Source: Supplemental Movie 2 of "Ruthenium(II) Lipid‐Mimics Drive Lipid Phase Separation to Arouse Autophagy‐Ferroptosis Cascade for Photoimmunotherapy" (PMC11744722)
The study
The authors made luminescent ruthenium(II) complexes carrying alkyl chains of different lengths and tested how they act on natural lipids in a dish, on cultured cancer cells, and on tumours in mice. Ru-LipM is the complex with two dodecyl chains.

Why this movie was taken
It belongs to the cell-free tests. There are no cells here. The phospholipid DMPC (100 µM) and Ru-LipM (10 µM) were dried from chloroform in a confocal dish, resuspended in 2% Tween-20 buffer, and filmed on a laser scanning confocal microscope. Ru-LipM is itself luminescent (excited at 488 nm, collected around 607 nm); the red/pink colour is most likely its emission, over what looks like a transmitted-light image. The paper calls the round bodies microdroplets. Single panel; red arrows added by the authors mark places to watch. A white scale bar is shown, but its length is not printed in the frames; the frame interval is not given and there is no clock.

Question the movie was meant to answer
How do the microdroplets in this mixture behave over time, on their own and next to one another?

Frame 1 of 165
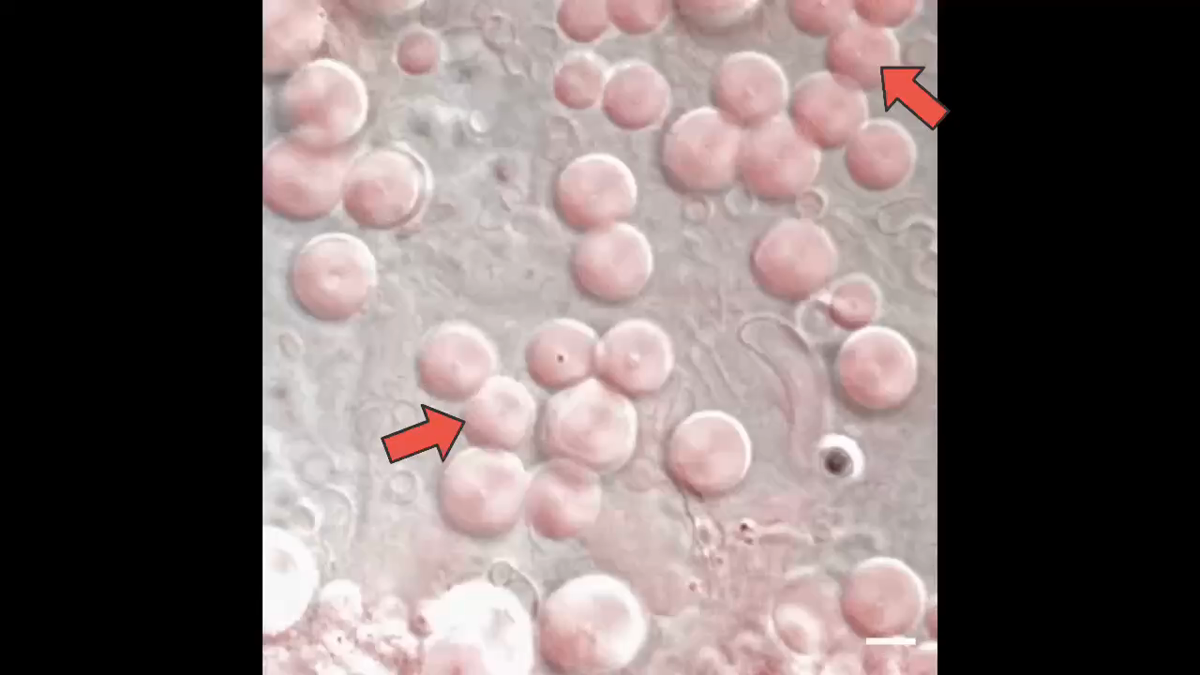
The system is a cell-free mixture that has assembled itself: DMPC, a two-tailed phospholipid that forms bilayers in water, and Ru-LipM, whose two dodecyl chains should let it pack among the lipid tails while its charged ruthenium head faces water. Tween-20, a detergent, can loosen bilayers and coat oily surfaces. With no proteins or energy supply, any shape change must come from surface tension, membrane bending, molecular exchange or flow. The experiment asks whether the microdroplets stay stable, reshape, or adhere and fuse with neighbours.

At the start, Ru-LipM has already partitioned unevenly. Its emission fills the round microdroplets across their whole width, so it probably sits throughout their interior, as in a dense droplet or tightly stacked multilamellar body, rather than in one surface membrane. The thin-walled vesicles and curved tubules between them emit little, and are probably richer in DMPC and detergent. Emissive clumps at the lower edge may be film still hydrating.

Many microdroplets sit in pairs or clusters, including both marked ones, yet most keep their own rounded outlines. They appear to be touching or overlapping in depth without having merged, which suggests that something, perhaps charge or a detergent coat, holds their interfaces apart. One frame cannot show whether this arrangement is stable.

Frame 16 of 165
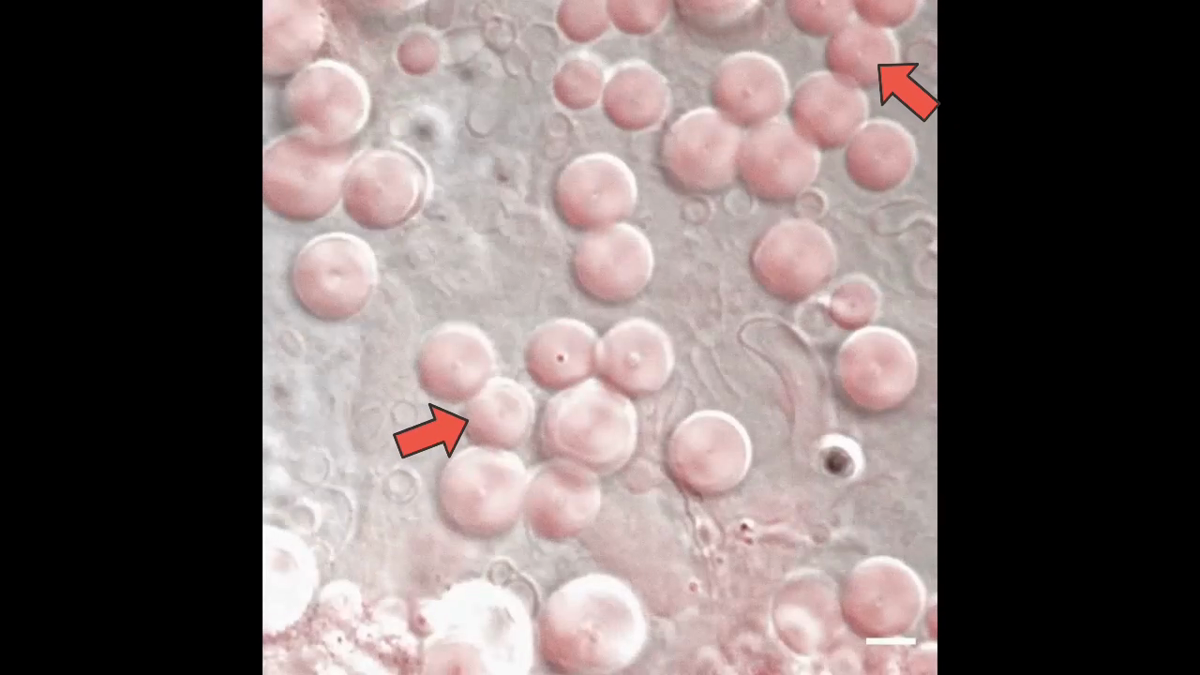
The microdroplets are holding their contacts without coalescing. The pairs and clusters keep their neighbours and separate outlines, and no emissive bridge visibly widens between them. This supports the earlier idea of a barrier at their interfaces, although some apparent contacts may still be overlaps in depth. The lower marked droplet looks slightly narrower and shows a clearer inner ring, but this could be a small shift in height rather than loss of material.

The weakly emissive vesicles are more mobile: in the upper left gap, thin-walled bodies drift and change outline while the large droplets beside them stay put. The vesicles are probably floppy and carried by thermal motion or slow flow, whereas the droplets may have settled or stuck to the glass.

One droplet beside a small vesicle keeps a slightly angular outline. A simple low-viscosity liquid drop should round up quickly, so its interior may be ordered, as in stacked bilayers, or its edge may be pinned.

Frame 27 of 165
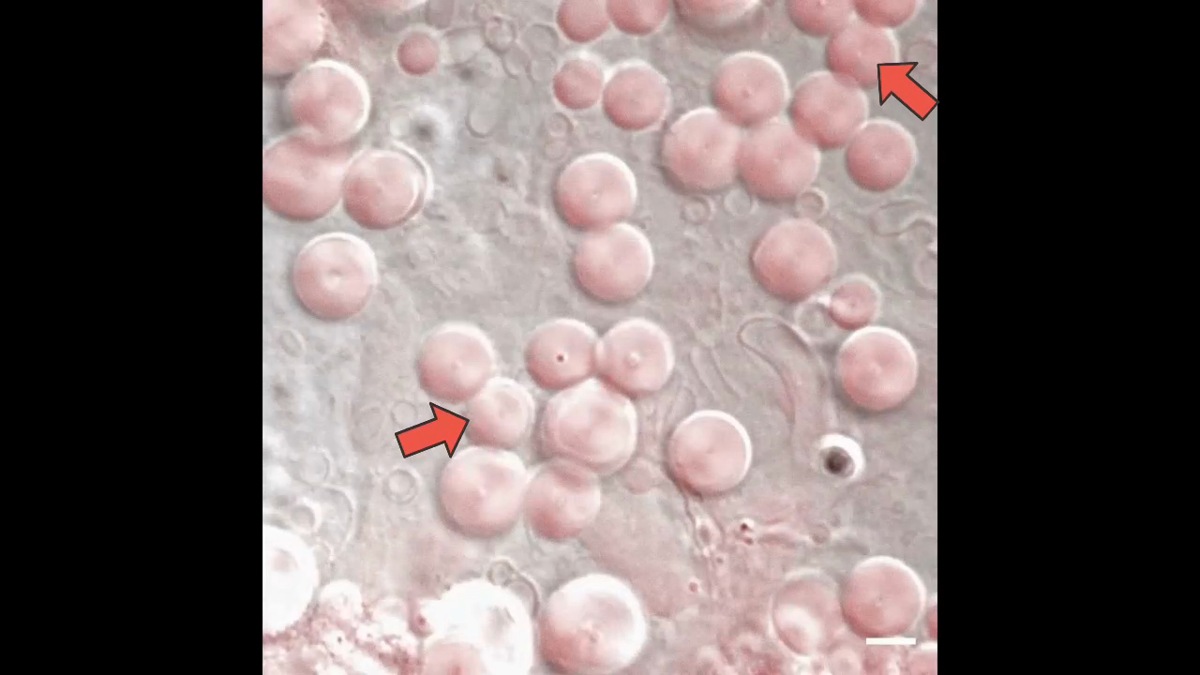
The system did not visibly change over this interval. Neither the microdroplets nor the thin-walled vesicles in the upper left gap shift at all, although those vesicles had moved a moment earlier. Small, floppy bilayers in water should keep flickering and drifting, so this is probably one recorded image held across these frames. The stillness therefore says nothing about settling, adhesion or stiffness.

The arrangement itself is still informative. The angular droplet keeps a corner on the side away from its small neighbour, which fits an ordered, slowly yielding interior or a pinned edge. Beside it, the small emissive droplet sits against a thin-walled vesicle that is nearly dark, so Ru-LipM probably strongly favours the droplet phase, or the two bodies are not truly continuous.

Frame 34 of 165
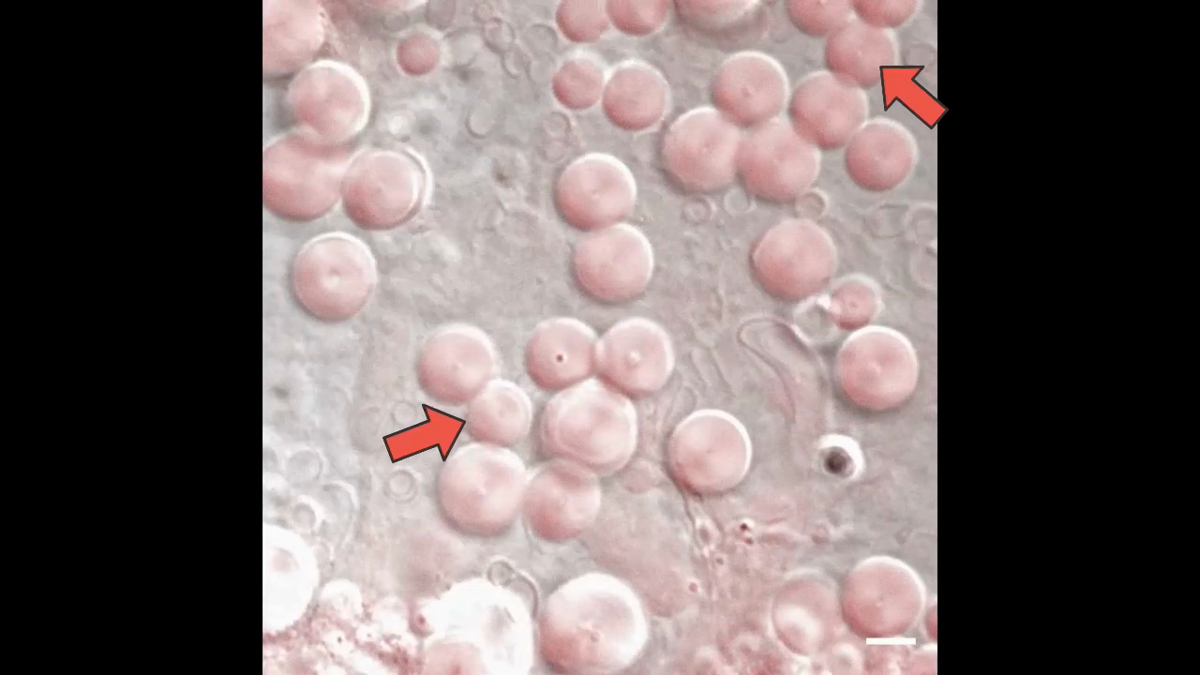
The lower marked microdroplet is losing material. It is about 8% narrower than in the previous image and about a tenth narrower than at the start, which would be roughly a quarter of its volume if it is a sphere. The large droplet below it reaches slightly further up as it recedes. A general refocus explains this poorly, because isolated droplets do not narrow; most are about 1% wider than at the start. Curvature gives a smaller drop a higher internal pressure, which could push lipid and Ru-LipM into larger neighbours, but no neck is visible and the droplet still has its inner ring and separate boundary. The upper marked droplet is unchanged, and no pair has fused.

The weakly emissive membranes also reshape. Near the right edge, below the upper cluster, a long, looping thin-walled vesicle gives way to shorter, rounder outlines. A floppy bilayer can do this through thermal bending, because it has spare area for its volume, but it may instead have pinched in two or rotated in depth. In the upper left gap, a poorly focused body disappears from view, consistent with drift in the fluid.

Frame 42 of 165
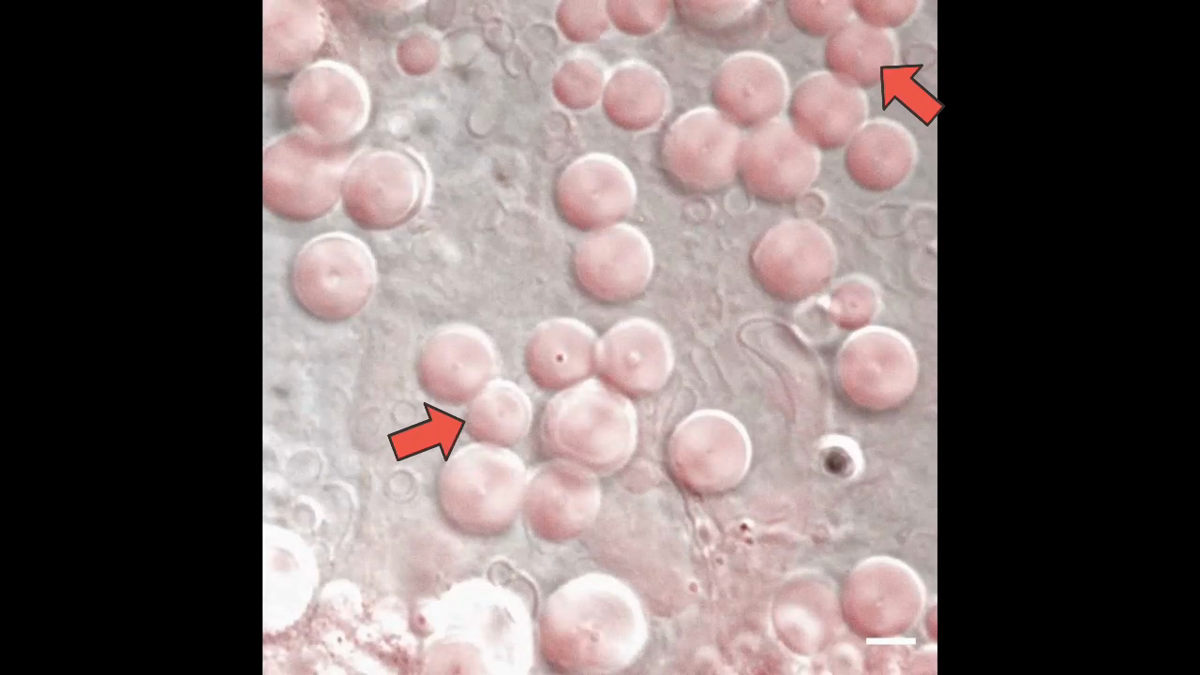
The system did not visibly change over this interval. The lower marked microdroplet keeps its reduced size and inner ring, the upper one stays separate from its neighbours, and every thin-walled vesicle holds exactly the same outline. This is probably one recorded image held again, so it neither supports nor weakens the loss of material from the lower droplet, and it cannot show whether the vesicles are stuck or free.

The shapes still carry some information. The long hairpin-shaped vesicle below the angular droplet has far more membrane area than a sphere of its volume would need, so it is probably slack. The angular droplet's corner remains consistent with a stiff interior or a pinned edge.

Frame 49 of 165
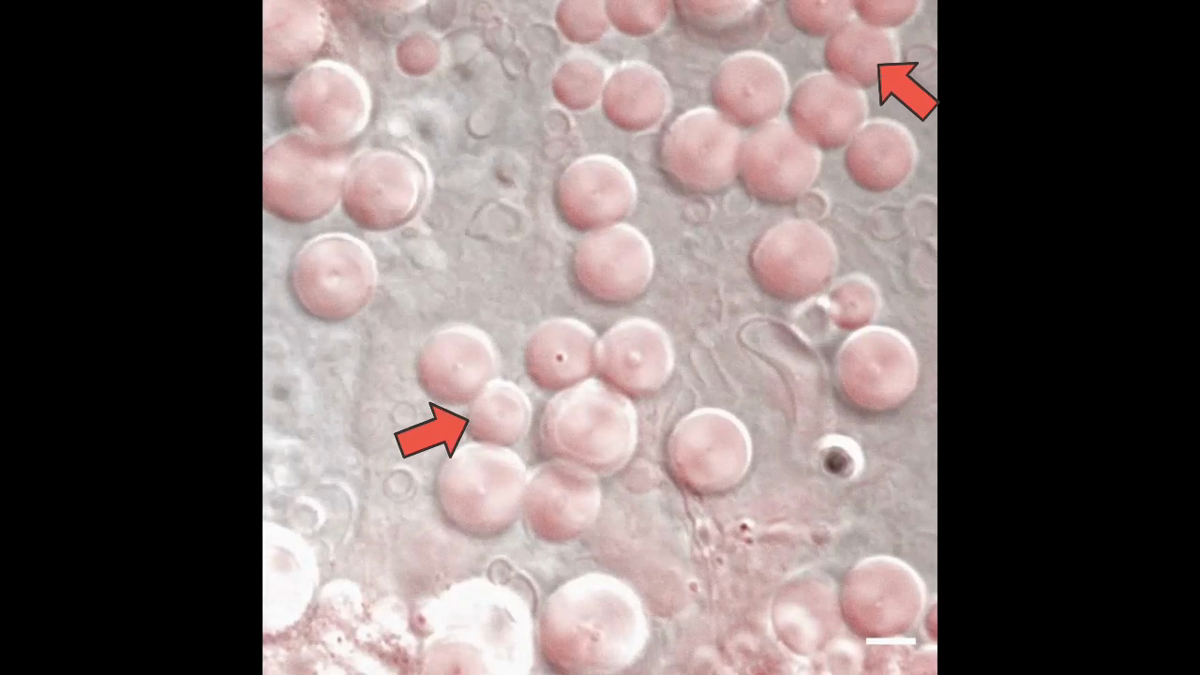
The weakly emissive membranes reshape while the microdroplets hold their contacts. Left of the central stacked pair, a thin-walled body that was only a faint set of lines now shows a closed, wrinkled outline. A taut vesicle would be round, so this one probably has spare bilayer area for its volume, although it may simply have drifted into focus. Near the right edge, below the upper cluster, separate rounded vesicles still lie side by side without visibly rejoining.

The lower marked droplet narrows by less than 2% in this step, so its loss is uneven, but it does not recover its earlier width. Meanwhile most isolated droplets are now about 2% wider than at the start. Because they touch no visible partner, they are probably taking up material or water through the fluid, or flattening on the glass. The upper marked droplet does not merge or shrink. The small emissive droplet and the nearly dark vesicle beside it remain distinct, so contact alone is not enough to spread Ru-LipM visibly between them.

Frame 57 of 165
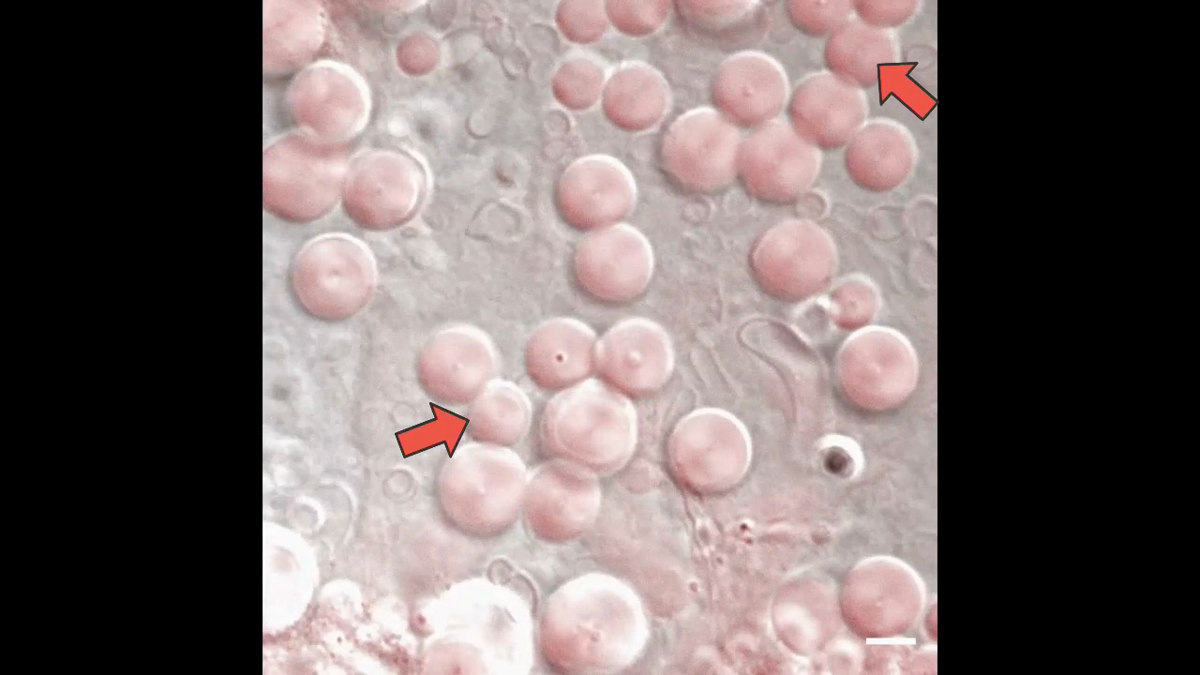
The system did not visibly change over this interval. Both marked microdroplets keep their size and separate edges, no pair has fused, and the wrinkled vesicle left of the central stacked pair keeps every kink in its outline. A free, slack bilayer should flicker, so this is probably one recorded image held again rather than a stiff or stuck membrane.

Whether these membranes are fluid remains open. DMPC bilayers are known to melt near 24 °C (PMC6172256), so at room temperature they could be close to the gel state, but Ru-LipM and Tween-20 would shift that point and the temperature here is not given. The small vesicle touching the underside of the upper cluster is weakly emissive, a second contact across which Ru-LipM has not visibly spread.

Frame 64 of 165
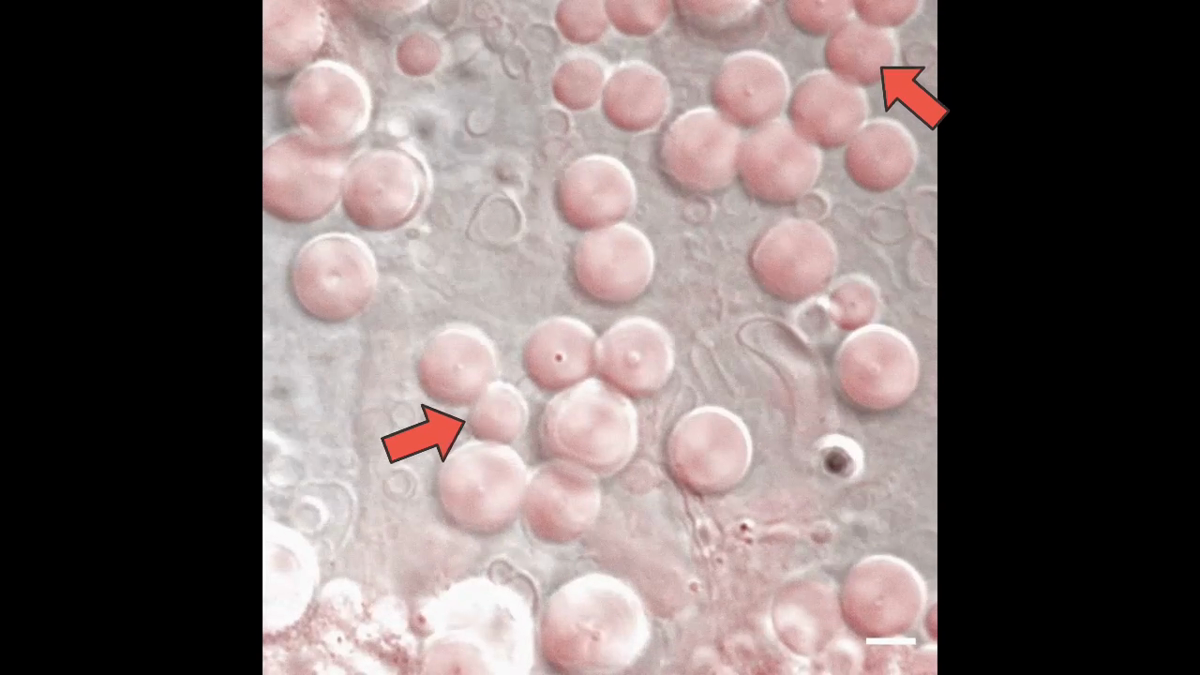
The lower marked microdroplet loses more material in this step. It narrows by about 8% and its inner ring fades, which leaves it nearly a fifth narrower than at the start and with a little over half its volume if it is a sphere. The isolated droplets have not narrowed with it; many are about 3% wider than at the start, so a general refocus is an unlikely cause. Loss to the fluid or to its neighbours would fit, but no fusion neck is visible. The upper marked droplet remains separate, without a clear size change. In the central stacked pair, the upper droplet is now about 4% narrower than at the start while the lower one is about 3% wider, a possible second case of unequal exchange between touching partners.

The wrinkled vesicle left of that pair now has a smooth, rounded-triangular outline with a blunt tip and a round ring inside it. Its bilayer probably lost spare area or gained volume, for example as water entered or detergent carried lipid away, and the ring may be a second membrane nested within. These changes arrive together, so the time between the two recorded images is unknown.

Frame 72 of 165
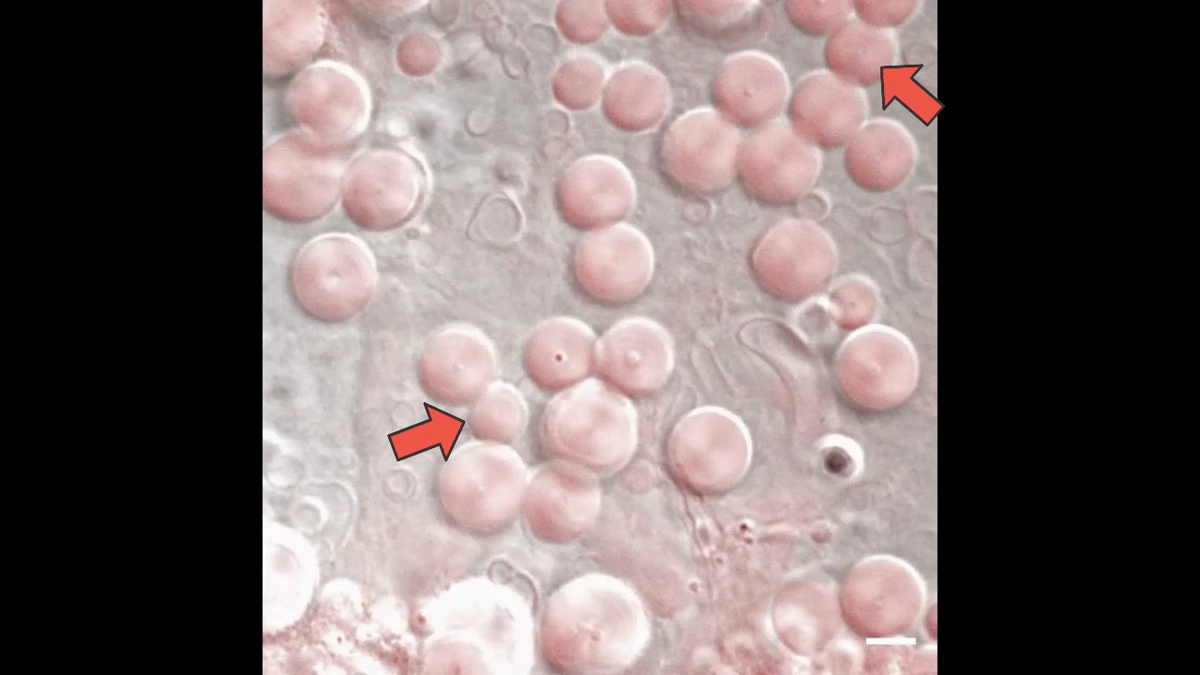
The system did not visibly change over this interval. The lower marked microdroplet keeps its reduced size and its contacts with the large neighbours above and below, the upper one stays separate, and no neck opens in its cluster. The vesicles are equally still, so this is probably one held image. It cannot show whether the droplet loses material steadily or in bursts.

The vesicle left of the central stacked pair has its blunt tip close to a small body just above it. A free, taut bilayer would round up, so the tip is probably drawn out by adhesion or a fine tether, or the two may only overlap in depth. The small emissive droplet and its weakly emissive partner remain distinct.

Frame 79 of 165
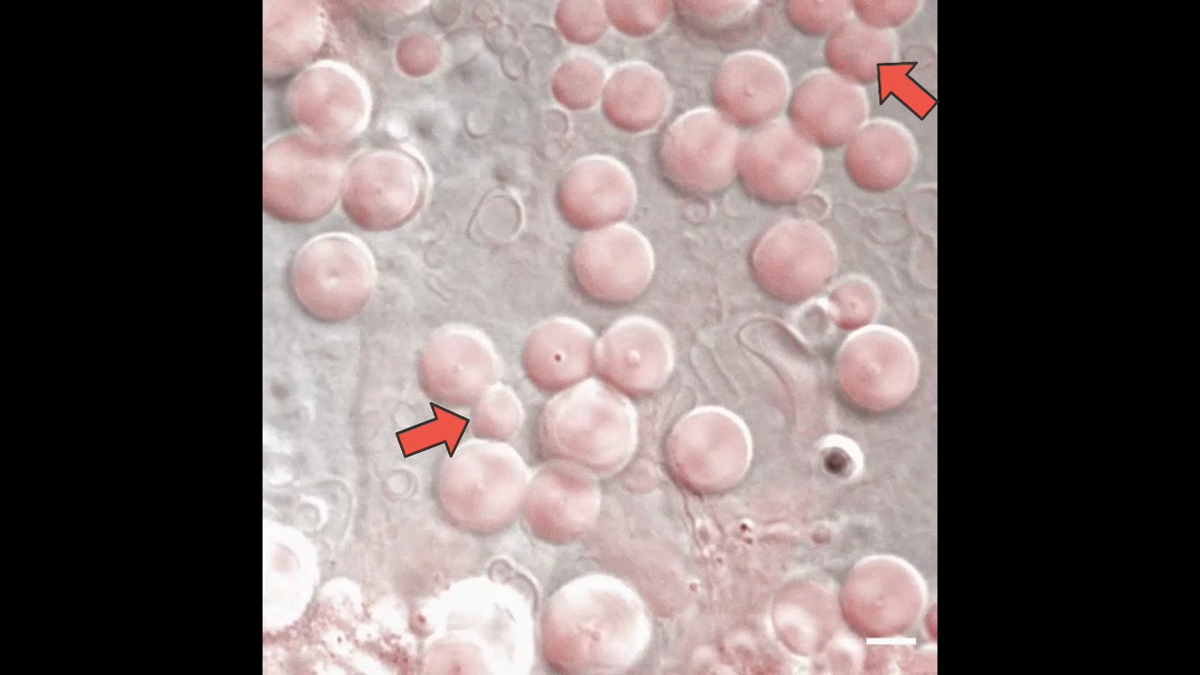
The lower marked microdroplet keeps losing material. It narrows by about another tenth, to a little under three quarters of its starting width and about two fifths of its starting volume if it is a sphere, and its top becomes slightly pointed against the large droplet above. Most isolated droplets are meanwhile about 3–4% wider than at the start, so a general refocus does not account for the loss. Higher curvature gives a small drop higher internal pressure, which would push lipid and Ru-LipM into larger neighbours through a hidden contact or, with Tween-20 micelles as carriers, through the fluid. The large droplet below reaches slightly further up toward it, but with other droplets widening too, that gain cannot be credited to this one. No neck can be seen, and rising or sinking between the neighbours remains possible.

The vesicle left of the central stacked pair keeps its rounded-triangular wall and inner ring almost unchanged. The upper marked droplet stays separate and unchanged.

